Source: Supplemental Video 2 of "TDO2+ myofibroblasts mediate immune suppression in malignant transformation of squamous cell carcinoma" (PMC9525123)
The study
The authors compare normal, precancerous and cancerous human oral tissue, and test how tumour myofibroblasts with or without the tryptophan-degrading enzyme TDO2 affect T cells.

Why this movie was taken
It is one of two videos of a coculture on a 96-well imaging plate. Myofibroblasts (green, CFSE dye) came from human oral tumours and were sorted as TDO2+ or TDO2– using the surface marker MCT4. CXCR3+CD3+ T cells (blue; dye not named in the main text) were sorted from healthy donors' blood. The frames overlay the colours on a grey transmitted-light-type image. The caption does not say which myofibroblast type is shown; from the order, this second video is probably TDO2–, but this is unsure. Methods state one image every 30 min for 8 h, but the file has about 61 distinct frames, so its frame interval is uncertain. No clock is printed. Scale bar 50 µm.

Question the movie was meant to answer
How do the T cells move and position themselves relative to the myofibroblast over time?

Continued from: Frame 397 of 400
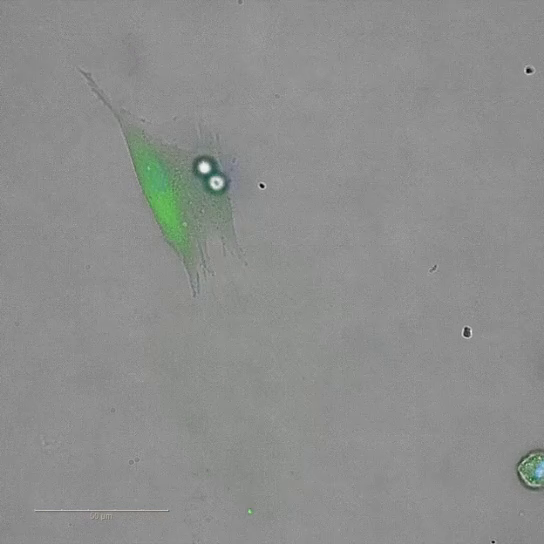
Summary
A myofibroblast moves by balancing actin-driven protrusion, actomyosin contraction and adhesion. T cells near it can crawl, attach or be carried. The file holds only 17 different images, evenly spaced and each repeated, which fits the stated 30 min for 8 h; times below assume that.

At the start (frame 1) the myofibroblast was a spindle about 180 µm long, with seven mostly round T cells around it. T cells in view rose to about 13 (frame 27, 0.5 h), fell to two (50, 1 h), then reached about 16 (100, 2 h), with several 7–15 µm from one flank. Two met the original front by frame 75 (1.5 h) and probably stayed. They moved in and out with it (100–173), then lay over the body from 197 (4 h) to the end, refractile and almost without visible dye.

Meanwhile the original front became a retracting rear and a lamella spread at the opposite end (from 197). Ends then extended and withdrew repeatedly (319–392). The body, almost still for 2.5 h, ended about 37 µm toward its original tail. The cell finished roughly 95 µm long but wider: its CFSE-bright area stayed near 1,100 µm². Free T cells came near again at 344, were down to two by 368, and had left by 392 (8 h).

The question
This movie answers the question partly. It shows position well: free T cells repeatedly lay about 10 µm from one flank without visible contact (frames 27, 75–222, 344) and the groups then dispersed (50, 246–319, 368–392). Only the front pair kept lasting contact (75–397), and it was mostly carried by the myofibroblast.

How free T cells move is less clear. They jump between samples, so few can be followed, almost none has a migrating shape, and drifting debris makes flow an alternative. Flank groups also kept forming beside one fixed particle, so a sticky patch of dish could help. The movie alone establishes neither attraction nor repulsion.

Companion Video 1 looks different: a crowd builds along a myofibroblast, with about 20 or more T cells within 25 µm in most later images, against at most seven here. A later paper summarises this study as showing that TDO2+ myofibroblasts attract T cells through CXCL9, CXCL10 and CXCL11 acting on CXCR3 [PMC12955909]. The contrast would fit if Video 1 is TDO2+ and this one TDO2–, but neither cell's type is confirmed here, and one field of each, with different T-cell numbers, cannot test TDO2.

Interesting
1. The paired passengers keep their spacing, ride with the front, then cross onto the body. This probably means adhesion to the myofibroblast and to each other; I am fairly sure they are coupled to it, but unsure they are alive. Similar refractile, dye-poor cells lie over the myofibroblast in Video 1. Z-stacks with a viability dye, actin and membrane reporters, and ICAM-1 or integrin blockade would test this.

2. The myofibroblast roughly halves its length, widens and reverses polarity, with later oscillations. The shape change is clear; the cause is not. T-cell contact, contractility or imaging stress could contribute. Imaging with and without T cells, with Rac and myosin reporters and mild myosin inhibition, would separate these.

3. T-cell-channel signal appears over the myofibroblast's probable nucleus at 75, fades, but stays there and brightens at 392. CFSE was brightest before it appeared, so bleed-through is unlikely; dye passed from T cells, or autofluorescence, is possible. A similar patch shows in Video 1. The rounded cell at the field's edge also carries both dyes when first seen at 27; it goes from ragged to smooth-edged, and its T-cell-channel region could be its nucleus or T-cell material. Confidence is low. Single-dye controls, confocal imaging, and lineage and death markers would help.

